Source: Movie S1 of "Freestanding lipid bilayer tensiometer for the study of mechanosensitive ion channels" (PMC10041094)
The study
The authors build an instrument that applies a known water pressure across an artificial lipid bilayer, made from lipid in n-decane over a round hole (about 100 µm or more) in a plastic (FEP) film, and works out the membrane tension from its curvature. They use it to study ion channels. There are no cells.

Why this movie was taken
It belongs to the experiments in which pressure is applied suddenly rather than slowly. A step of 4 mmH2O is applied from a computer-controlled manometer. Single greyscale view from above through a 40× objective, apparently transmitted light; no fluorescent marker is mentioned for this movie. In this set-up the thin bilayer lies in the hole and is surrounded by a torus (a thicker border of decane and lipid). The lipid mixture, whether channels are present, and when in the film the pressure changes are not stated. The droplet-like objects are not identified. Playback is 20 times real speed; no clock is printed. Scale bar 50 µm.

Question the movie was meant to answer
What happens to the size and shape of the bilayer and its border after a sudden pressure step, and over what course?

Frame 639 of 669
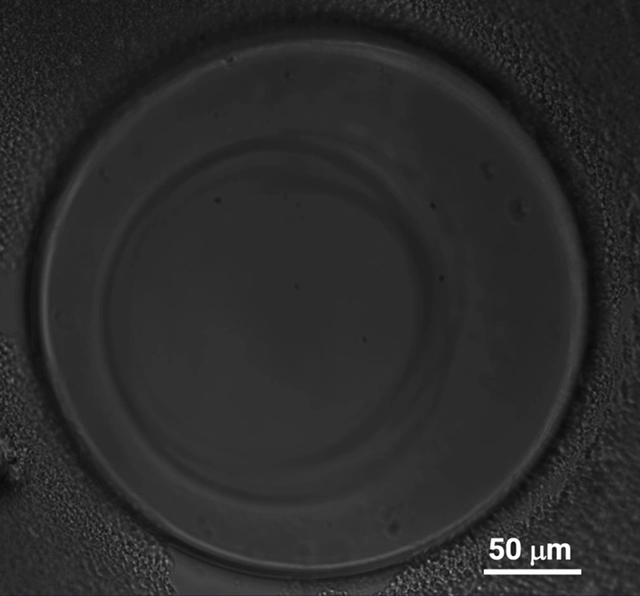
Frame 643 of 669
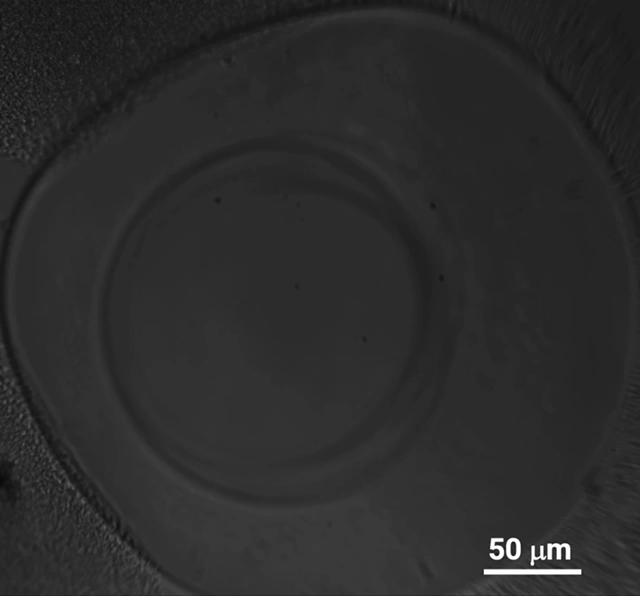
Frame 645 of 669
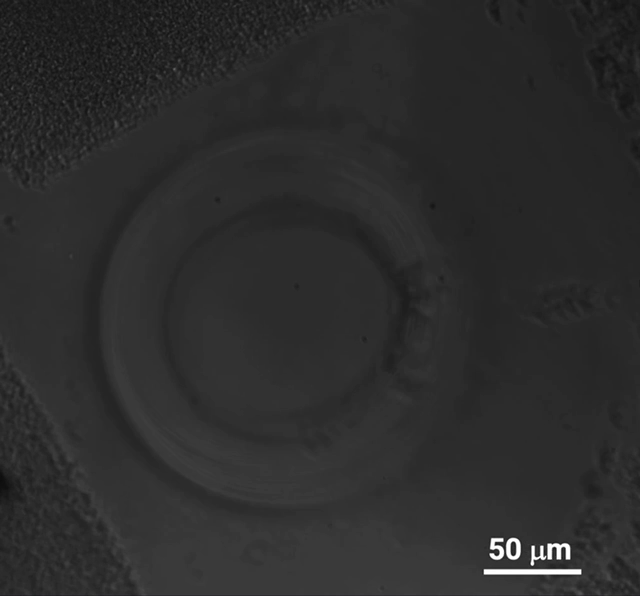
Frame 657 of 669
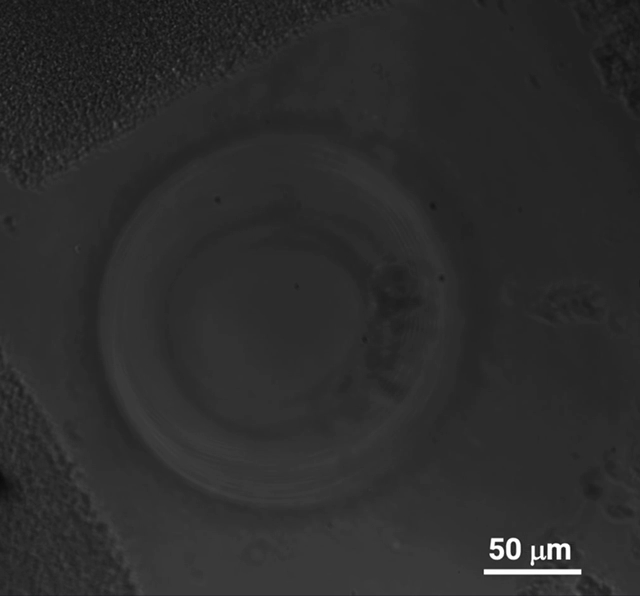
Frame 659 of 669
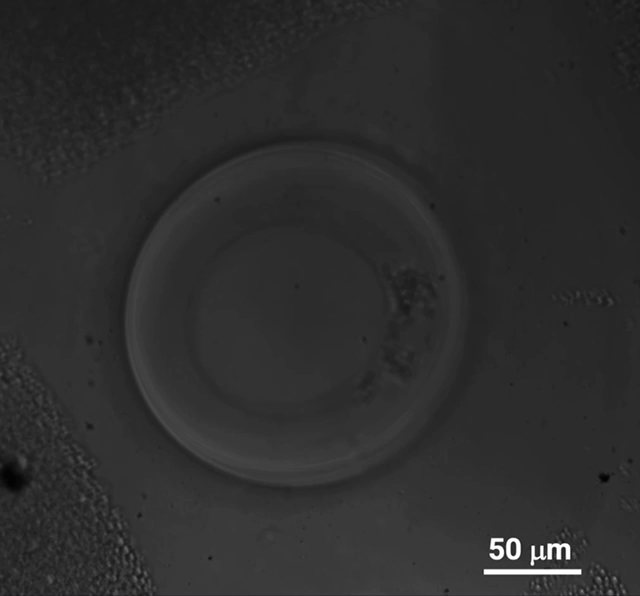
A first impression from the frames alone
In the runaway the same inclusions jump outward with the margin: a different mode of expansion. Seen: after lagging for hundreds of frames, the spots move out by roughly 26-30 µm in four frames, as far as the margin or farther. The upper and lower spots move in different directions, so this is not just a sideways shift. Inference: a sphere that kept the area above the spots fixed should have moved them only a few micrometres. Either the bulge flattens like a pancake, perhaps pressing onto the plastic, or film area is gained above the spots from stored solvent or lipid. Established: a bilayer tolerates only a few per cent of molecular area strain before rupture, so stretching alone is unlikely. The runaway is therefore probably a change of shape or area supply and not just faster inflation.

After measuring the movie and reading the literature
Final membrane jump is the pressure being released
The sudden outward jump of a blown-up artificial membrane and the specks on it is real, but it comes when the instrument was programmed to remove the pressure, so it is probably not a new way for the membrane to run away.

No pressure log accompanies this film and the manometer cannot be held still after the fact, so the cause below is inferred from timing and a second movie.

A thin lipid film blown through a hole grows for about three and a half minutes under steady pressure. Specks on it lag behind the growing edge, then jump outward with it just before the bulge vanishes. The first reader took this for a second mode of runaway growth.

The jump is real, in one event. Four tracked spots were still to one pixel from frame 597 to 639. By 641 five of five had moved 1.5-1.9 µm outward, keeping pace with a round margin. By 643 four of five could be found again: three had moved 27-29 µm and one 11.5 µm. Three of three dust specks stayed put. A sphere with fixed area above the spots would move them only 3-8 µm. The reader was right that simple inflation fails.

The likely cause is ordinary (about 90%). The authors held the pressure for 210 s and then returned it to zero. The jump comes 628 frames after the first response, matching 210 s at a third of a second per frame. Stills from this movie appear in Fig. 8A, whose area trace drops near 220 s. In Movie S2 the torus border moves outward before contraction at five of five apparent releases, but only four clearly exceed the largest of 194 control windows. The authors attribute capacitance spikes at pressure steps to manometer movement. Against a simple account, four of four S2 onsets move inward, and S1's onset is unmeasurable. A ring remains afterwards and plotted area returns near its start, which argues against rupture.

The shape change is untested. At 643 the edge barely moves on 6 of 14 rays, beside droplets fixed on the plastic, and advances on the other eight. No area or conductance spike is visible near 220 s. These favour flattening. But the projected area among the spots grew 1.35-1.42 times, at or beyond what centred flattening permits, so added film or a sideways shift may contribute.

The nearest paper is the source itself. What is left as new is small: the spike treated as an artefact is accompanied by visible membrane movement. The last frames of this movie should not be used to infer how bilayers expand under load. A side view with logged pressure and capacitance through release would settle the shape; the same jump with the manometer still would refute this account.

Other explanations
1. Late runaway instability at constant pressure (about 6%). For: growth was continuing and no pressure log exists. Against: spots still to 1 px until 639; timing equals the programmed hold; S2 transients at releases, 4 of 5 above null.
2. Rupture (about 4%). For: collapse within one sampled interval. Against: a torus-like ring remains; plotted area falls to about 3x10^4 µm2, near the start, not zero. Quick reformation is not excluded.
Shape, given release (untested):
3. Real area gained above the spots from stored solvent, lipid or folds (about 25%). For: area factor 1.35-1.42 at or above the flat limit; uniform 2.7% dilation while still round. Against: no visible area spike for this pulse. 2.7% is bearable stretch (established); 38% is not.
4. Larger sphere with new film only at the neck (about 5%). Against: predicts 3-8 µm, seen 11.5-29 µm for the four found spots.
5. Translation alone (under 2%). Against: displacements diverge.
6. Focus, magnification or codec smear (under 5%). Against: 3 of 3 dust specks unmoved and the right strip swept of droplets. Codec ghosts do affect faint spots at 643.
A mixture of flattening, shift and some added film takes the remainder (about 20%).

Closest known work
PMC10041094 (opened, source paper) is the nearest: same membrane and protocol, and it reports capacitance spikes at pressure steps as a manometer artefact. Left as new: an optical counterpart at releases (4 of 5 above null in S2) and one large non-circular jump in S1.
PMC11192074 (opened, passages): later instrument with the same type of manometer; no release jump in the passages read.
PMC9144669 (opened, passages): planar membranes under pressure read by capacitance and conductance; no imaging of a release transient in the passages read.
PMC3806737 (search result only, not opened): ultrasound displaces planar membranes with under 1% area change.
Six searches gave nothing closer in open literature.

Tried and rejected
A circle fit locked onto its search limit and was discarded. Template matching failed for U2 and L at 643; hand positions were then checked by an automatic search, which supported 4 of 5 spots and failed for Lf2. An affine fit including the top and left spots has residuals up to 16 px, so the motion is not one uniform stretch. Cumulative tracking lost the fifth S2 release and was replaced by direct registration. Diameters at 291-351 mix in droplet edges. The S1 onset was tried twice and is not measurable. S2 onsets go inward in 4 of 4, opposite to the mainly upward area spike in Fig. 5A; unexplained. My earlier figures of 5 of 5 above noise and 0.7 px for the plastic edge were too strong and are corrected.

